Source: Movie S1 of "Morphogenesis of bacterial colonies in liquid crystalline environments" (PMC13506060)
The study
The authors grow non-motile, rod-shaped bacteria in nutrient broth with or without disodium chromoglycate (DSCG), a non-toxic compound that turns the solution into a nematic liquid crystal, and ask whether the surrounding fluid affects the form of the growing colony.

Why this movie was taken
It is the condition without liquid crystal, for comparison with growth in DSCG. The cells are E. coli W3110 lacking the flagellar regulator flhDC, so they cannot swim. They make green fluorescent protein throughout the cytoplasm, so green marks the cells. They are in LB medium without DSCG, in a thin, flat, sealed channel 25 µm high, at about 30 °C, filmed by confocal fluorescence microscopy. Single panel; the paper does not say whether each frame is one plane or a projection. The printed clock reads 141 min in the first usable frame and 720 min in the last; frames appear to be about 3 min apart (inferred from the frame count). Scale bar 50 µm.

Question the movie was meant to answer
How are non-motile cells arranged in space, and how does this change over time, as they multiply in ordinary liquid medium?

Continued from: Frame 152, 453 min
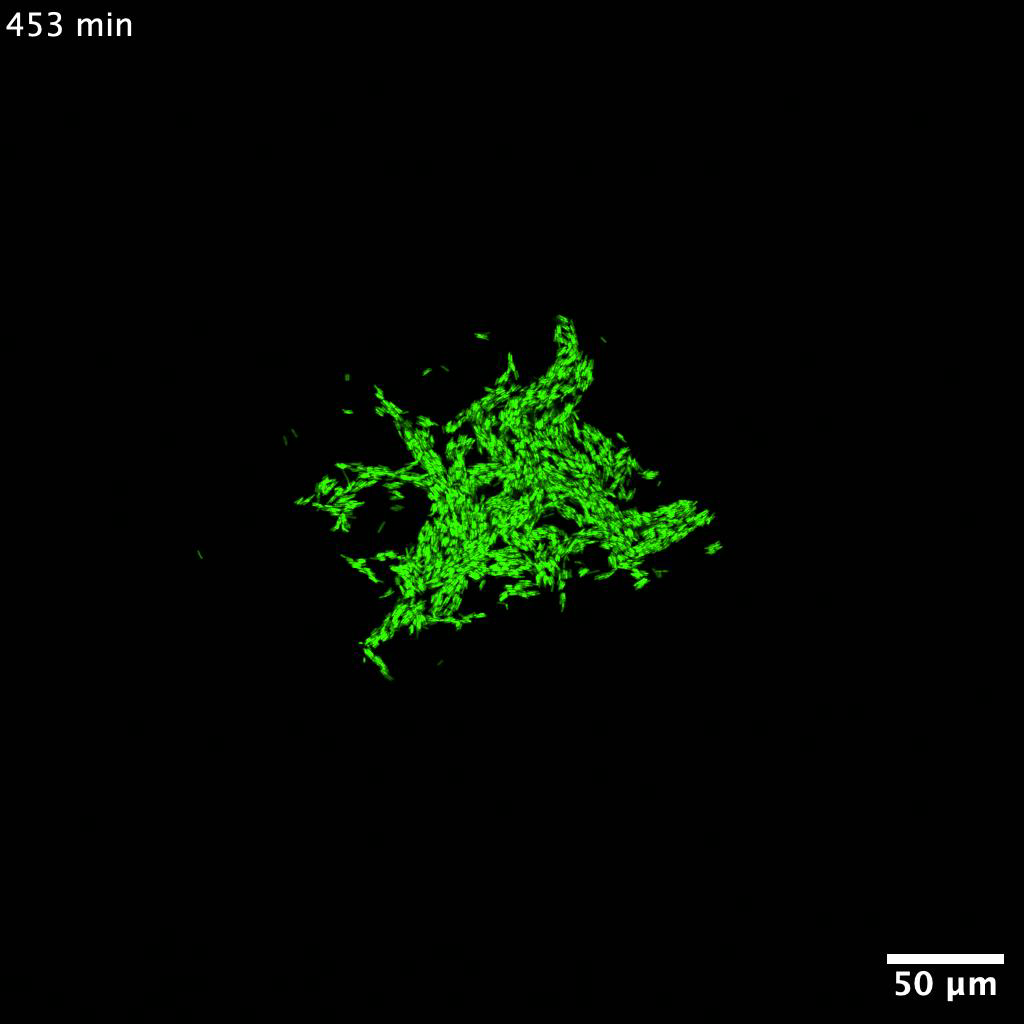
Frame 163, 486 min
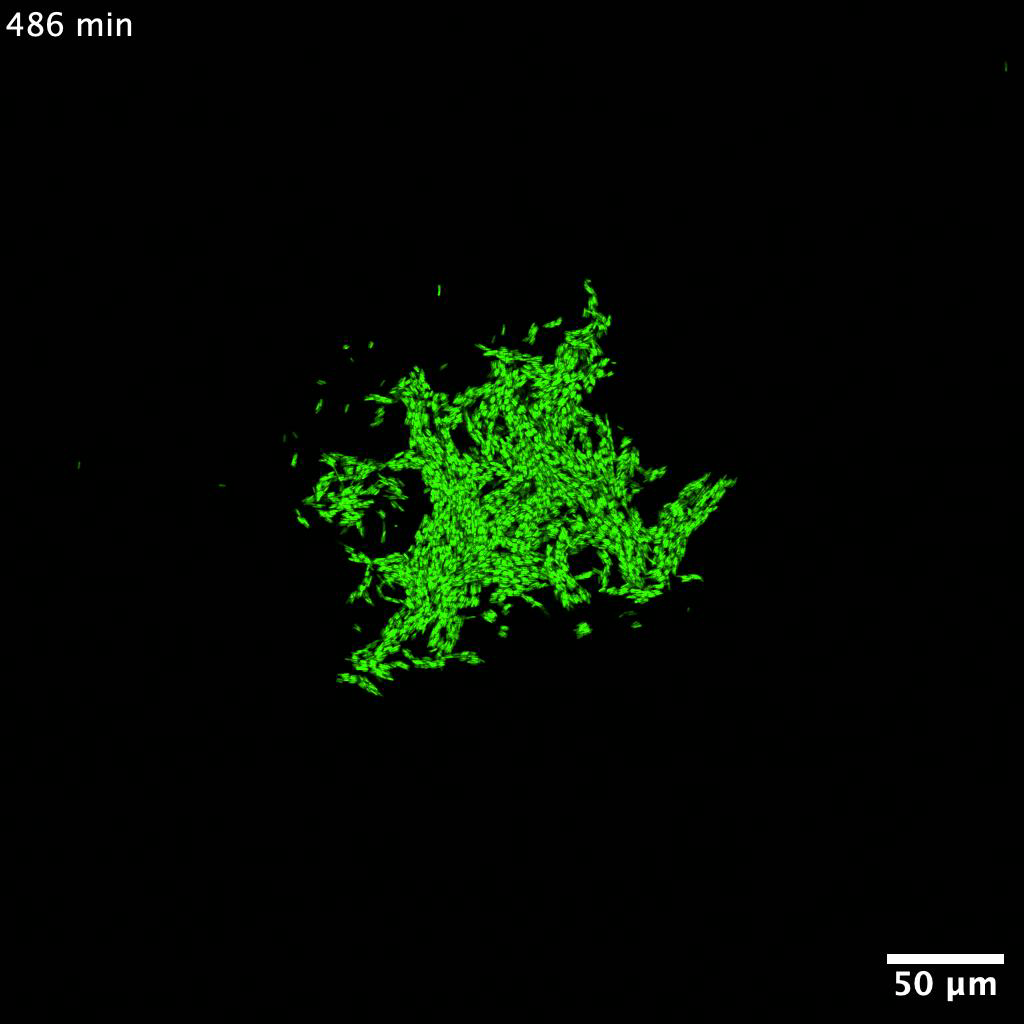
The colony is returning to growth-driven change: over these 33 min, probably about half a doubling, it thickens and expands, with its span rising from about 180 × 155 to 185 × 180 µm. Daughters fill much of the central mesh, so the left trunk becomes a broad band of mostly lengthwise rods, while bundles on the opposite flank slope another way. A few gaps persist near the edges.

The right arm pivots steadily as a coherent bundle, opening a deep notch against the adjoining flank. This gradual turn probably reflects cells being pushed outward at its base, although weak flow could contribute. The horn partly swings back and tapers to a thin chain, whereas the left arm stays displaced and fills out, so the earlier deformation was only partly reversed.

More single rods and small groups now surround the colony. One outlying rod could be followed until 465 min, wandering roughly 30 µm; by 468 min two rods lay about 5 µm apart there and then separated, one probably ending some 60 µm from the starting point, plausible for diffusion with slight drift. The dim pair meanwhile kept its place to within about 1 µm. This supports weak holding by walls or neighbours.

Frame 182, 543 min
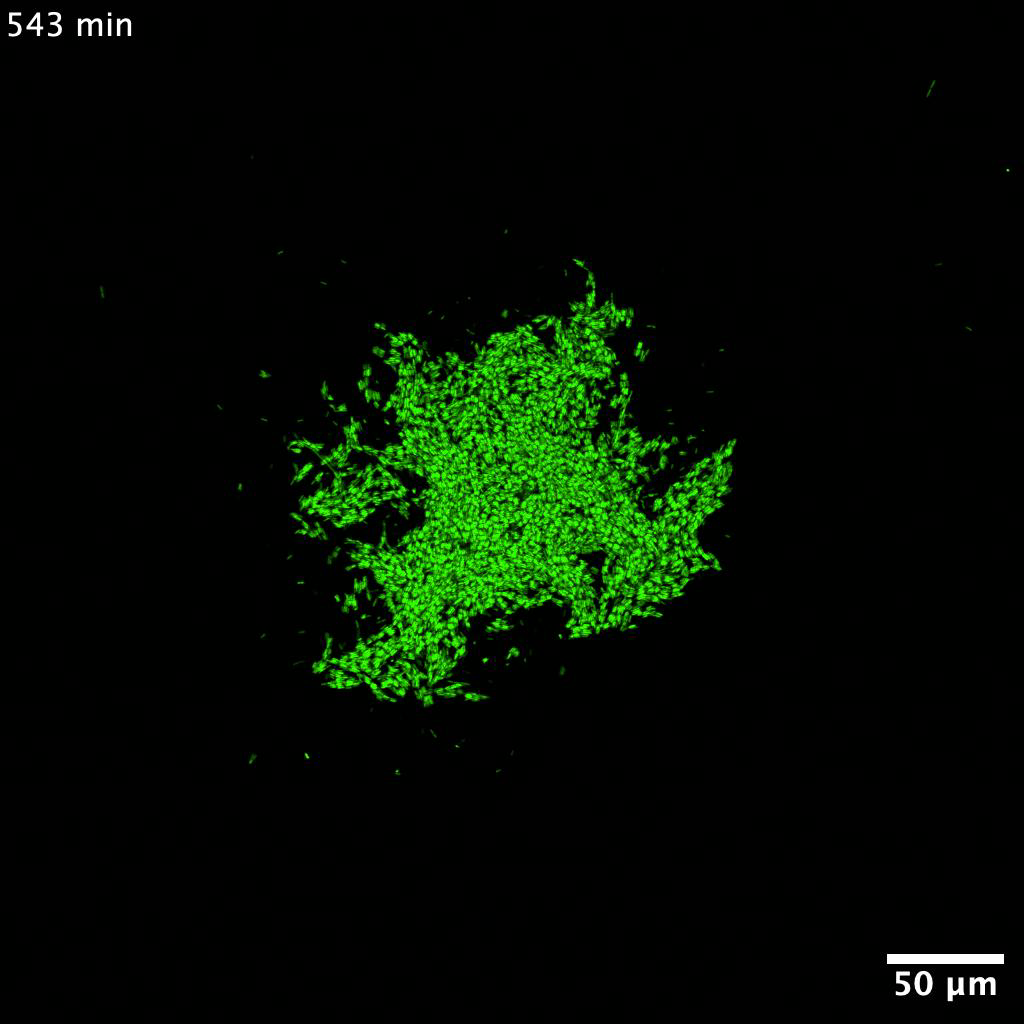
The colony now fills itself in and thickens rather than spreading. Over 57 min its span changed only from about 185 × 180 to 190 × 190 µm, while daughters closed most of the core's remaining gaps, broadened the lower lobe and right arm, and partly refilled the notch beside that arm. One hole near the base of that arm narrowed but persists. Total GFP signal in view nearly stops rising after about 525 min, which fits slowing growth, although cells hidden at other depths could contribute.

The lengthwise order of the left trunk fades gradually, and by 543 min most core cells appear as short spots without a shared direction. Crowded daughters probably tilt or buckle into the channel's depth, which would hide some growth from this view. Yet isolated rods outside the crowd also look shorter, with a median of about 2.3 µm after 525 min against about 3.3 µm before 486 min, and even the longest ones shrank. Cells may therefore be dividing at smaller size as nutrients run low, as E. coli cultures do on the way into stationary phase [PMC13018629]. Both may contribute.

More single rods now lie scattered well beyond the edge, so shedding probably continues, although most offspring stay in the colony.

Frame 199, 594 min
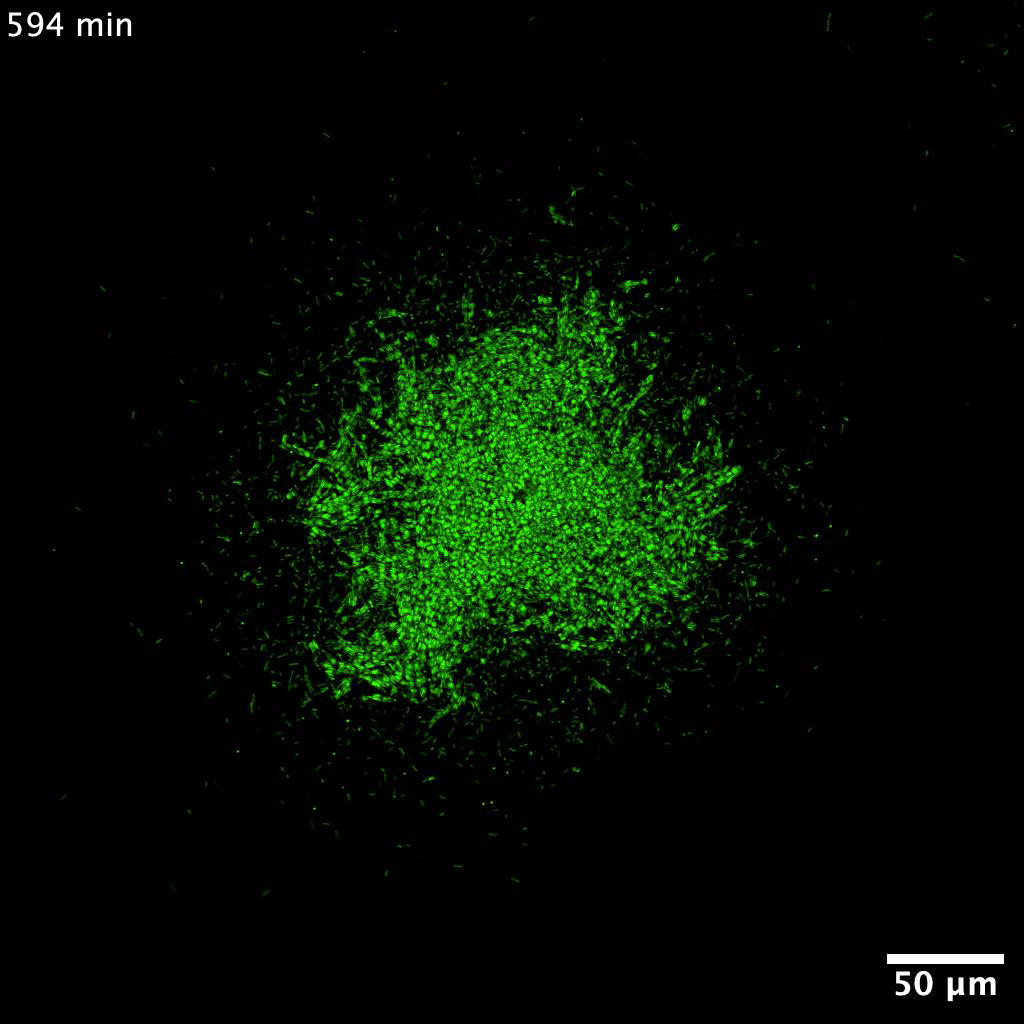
The colony has begun to shed cells in large numbers, the clearest change in its organisation so far. Cells lying more than about 110 µm from the centre rise from roughly ten at 540 min to about 30 by 550, 170 by 576 and over 400 by 594 min, when they surround the colony across roughly 300 µm. That is a doubling about every 10–12 min, far faster than these cells divide, so the halo is fed mainly by release and not by escaped cells multiplying. The dense body still spans only about 190 µm, and its right arm has frayed into thin bundles.

The halo lies on all sides and its rods show no common direction, which fits Brownian spreading better than one-way flow. Cells this size could diffuse several tens of micrometres in this time. Growth pressure in the filled core probably pushes daughters out, but so steep a rise suggests that cell contacts are also weakening, perhaps as nutrients or oxygen fall; the movie cannot separate these causes.

The hole at the right arm's base has closed. Total GFP signal stays nearly flat, and cells look smaller and dimmer, consistent with slowing growth, though a focus change could contribute.

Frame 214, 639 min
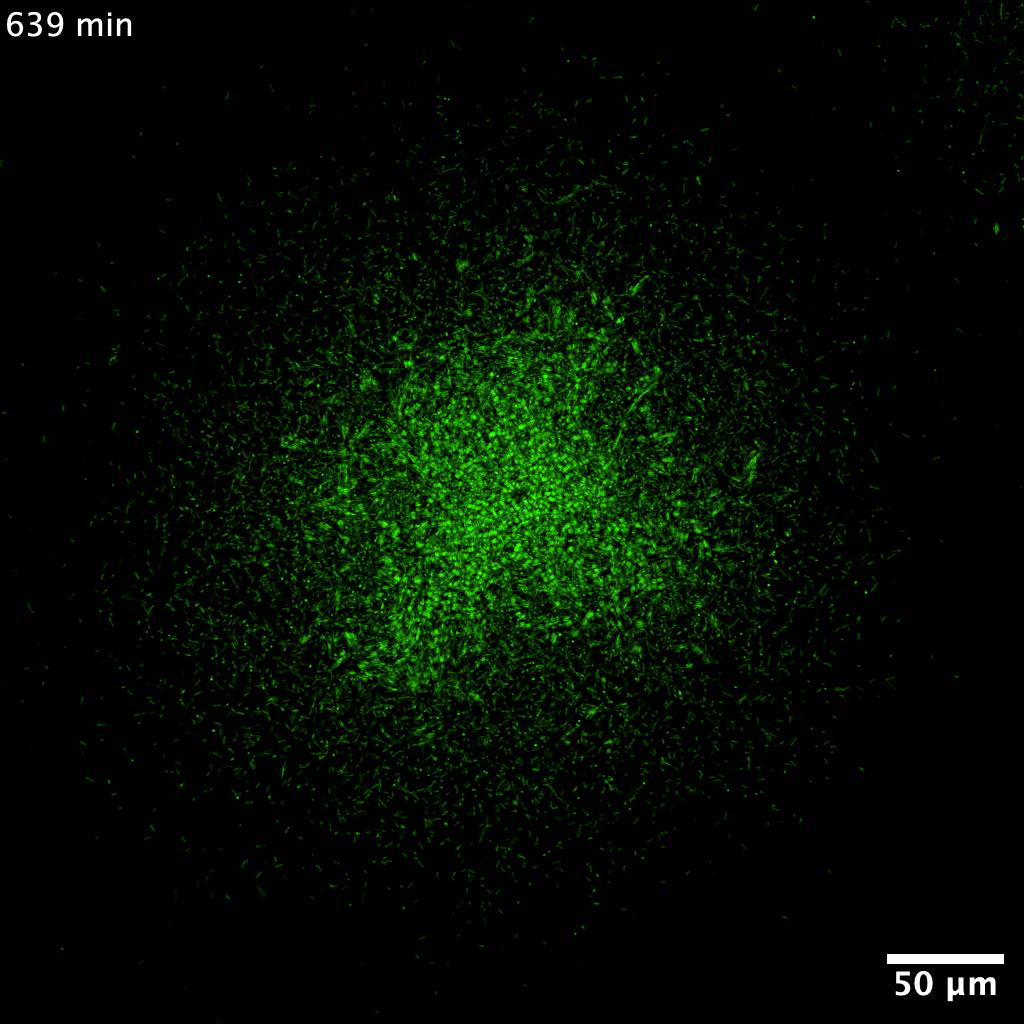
The colony is coming apart, turning from a dense body into a cloud of separate cells. Over these 45 min the halo grew from hundreds to more than two thousand rods and now reaches roughly 350–400 µm across. The body's sharp border dissolved as the left arm and lower lobe thinned, leaving a crowded core of roughly 100–120 µm. The loss is greatest in the body's outer half, where GFP signal per area fell by about a quarter, but the centre also lost about an eighth. The change is gradual and on all sides, and rods in the halo share no direction, as Brownian spreading would produce. Total signal in view hardly changed, so cells are mainly redistributing; divisions among freed cells probably add little.

Growth pressure alone should keep the body packed, so its thinning strengthens the case that contacts are weakening, although a focus change could explain some dimming. Cells also accumulate in the far upper corner, probably shed from another colony outside the field. Similar timing there would fit a shared cue, such as falling nutrients or oxygen, but this is a guess.

Release is uneven: a bundle on the upper right flank persists, while the frayed tip of the right arm came away as a clump by about 621–630 min and now lies apart, slightly farther out.

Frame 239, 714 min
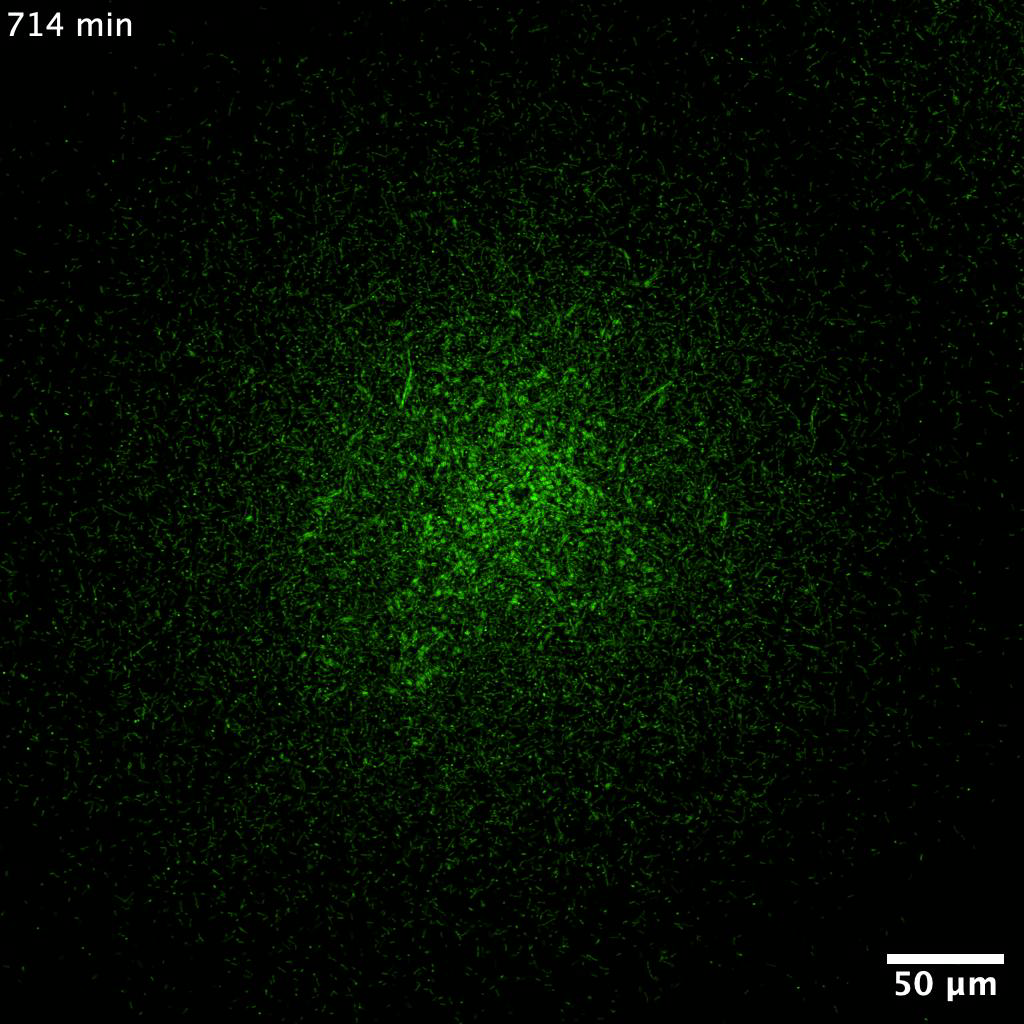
The colony has nearly finished turning into a dispersed suspension. Over these 75 min the core thinned steadily, faster before about 660 min than after, leaving only a loose patch roughly 70–80 µm across. The halo meanwhile spread over almost the whole 440 µm field and is merging with the cells from the far upper corner. Its density falls off smoothly with distance and its rods share no direction. Brownian motion could carry cells this size about 50 µm in this time, so diffusion is a sufficient explanation once contacts fail. Cells look finer, probably through division at smaller size, although faster jiggling or focus may contribute.

The halo's rise also slows strongly, from doubling in about 40 min to about 100 min, as the body that feeds it runs down and some cells leave the field. A few cells still hold: the upper right bundle and a thinned remnant of the lower lobe keep their places, probably through wall contacts, and a slender bundle stands out on the upper left flank. The clump off the right arm's tip, no longer anchored, thinned, turned and drifted about 20 µm outward before it was lost from view around 700 min.

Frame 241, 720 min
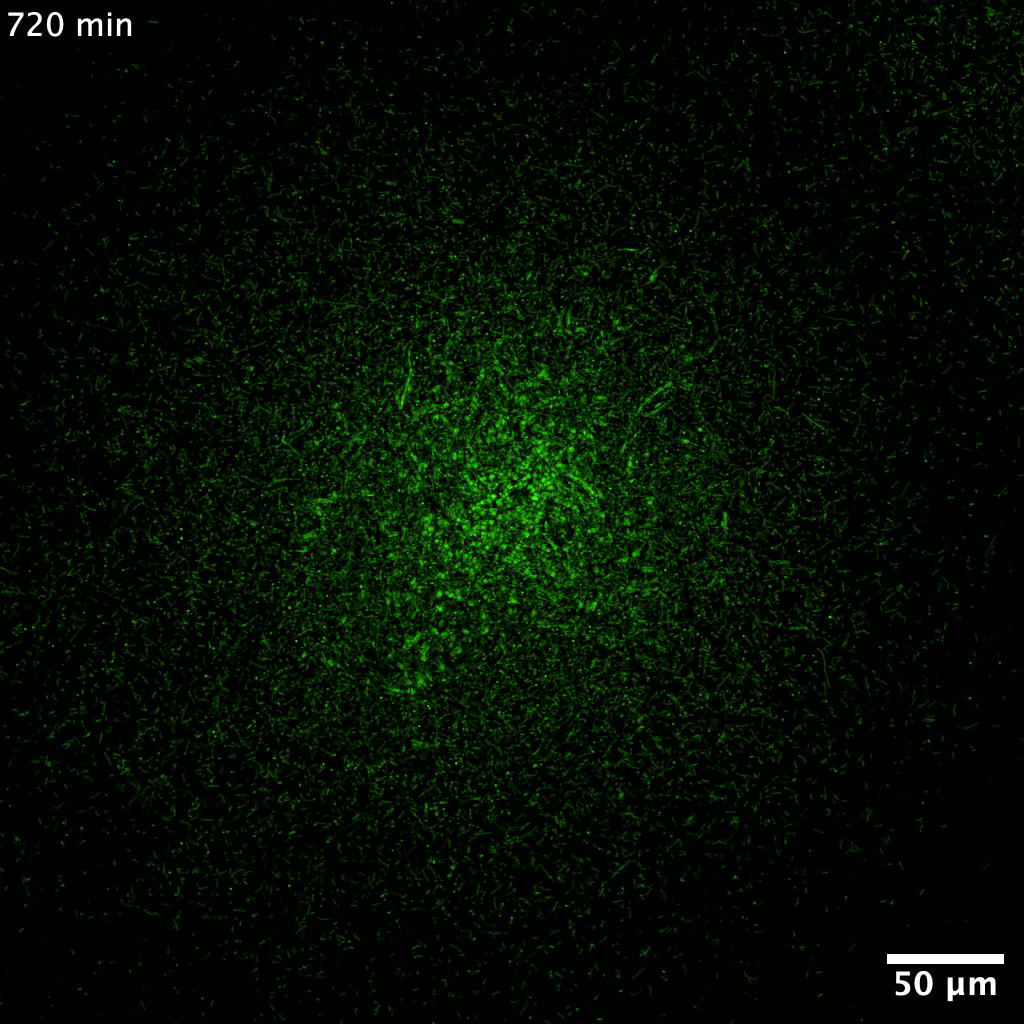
The population is still a dispersing suspension around a weakly held remnant, and its overall layout changed little in these 6 min, far less than one doubling. Single rods in the halo cannot be followed from one frame to the next, as expected if Brownian motion carries free cells about 15 µm in this time. By contrast, the slender upper left bundle and the lower lobe's remnant stayed put, so their cells are probably still held by the wall or each other. The upper right bundle also kept its place. A separate short bundle beside it, which pointed away from it just before, swung round to lie nearly parallel with it, so this second piece is held loosely enough to pivot.

The core patch stays about 70–80 µm wide, and many of its cells appear as short spots, probably rods standing partly end-on.

In LB, then, non-motile sisters first stayed together as a branching, locally aligned mesh, then filled it in, and finally separated. Alignment never spread across the colony. What triggered the late release remains untested here.

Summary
These *E. coli* lengthen and divide without flagella, so growth, Brownian motion, slight flow and contacts with neighbours or the wall probably determine where daughters end up. Two rods joined end to end at 0 min became about twelve loosely grouped rods at 141 min and very roughly 150 in splayed bundles by 300 min. Most offspring stayed close, and some that drifted off were recaptured. By 375–453 min they formed a branching network in which rods lay along their own strand, while strands pointed many ways. Thick bundles held, but thin joints hinged, broke and sometimes rejoined. At 453 min the whole colony shifted one way within 3 min, about 3 µm at the centre but 8–18 µm in the freer parts, probably dragged by flow. Daughters then filled the gaps, giving a dense body about 190 µm across by 543 min, as total GFP signal stopped rising. From about 540 min the population reversed course: single cells spread out on all sides, their number doubling every 10–12 min, faster than division allows, to hundreds by 594 min, and the body thinned. By 714–720 min a dilute, unaligned suspension surrounded a loose remnant. Weakening contacts followed by diffusion would explain this, but the trigger is unknown.

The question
Non-motile cells in LB show no colony-wide direction from about 300 min on, and only a weakening bias among the first few dozen, but they are not random at every scale. They pass from a small jumble (141 min) to splayed bundles (300 min), then a locally aligned, branching mesh (453 min), a filled body shedding cells (594 min) and a dispersed suspension (720 min). The movie answers this clearly for one colony's overall layout. It answers only partly for orientation inside the dense core, cell numbers and arrangement in depth, because the frames flatten or sample the channel. By itself it cannot show what DSCG changes, or how typical this colony is; in the companion DSCG movie, offspring form long thin chains that bend and gather into bundles, a form never seen here.

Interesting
First, cells stay together for hours without a liquid crystal to hold them. Antigen 43 or curli could bind them: both mediate clumping of this parent strain in other work, curli mainly at lower temperature and in later growth phases [PMC5056481], and the flagellar cascade normally restrains curli [PMC3634460]. Late-rising curli alone would not explain early cohesion followed by late release. Cohesion is fairly certain, its cause is not. Test adhesin deletions, a flagellin mutant with intact *flhDC*, and non-stick walls.

Second, release starts late, as growth appears to slow, and the body largely disperses within about two and a half hours. Starvation, low oxygen or regulated loss of adhesion could be responsible. Dispersal is clear, a shared cue is a guess. Supply fresh or spent medium by gentle perfusion, with constant-flow controls, and vary oxygen separately.

Third, core cells become short spots by 543 min. Crowding may tip rods upright, but isolated rods outside the crowd also look shorter, which favours division at smaller size as part of the answer; a focus change could contribute. Confidence is low to moderate. Take confocal stacks with a membrane dye, measure cell length and tilt, and compare channel heights.

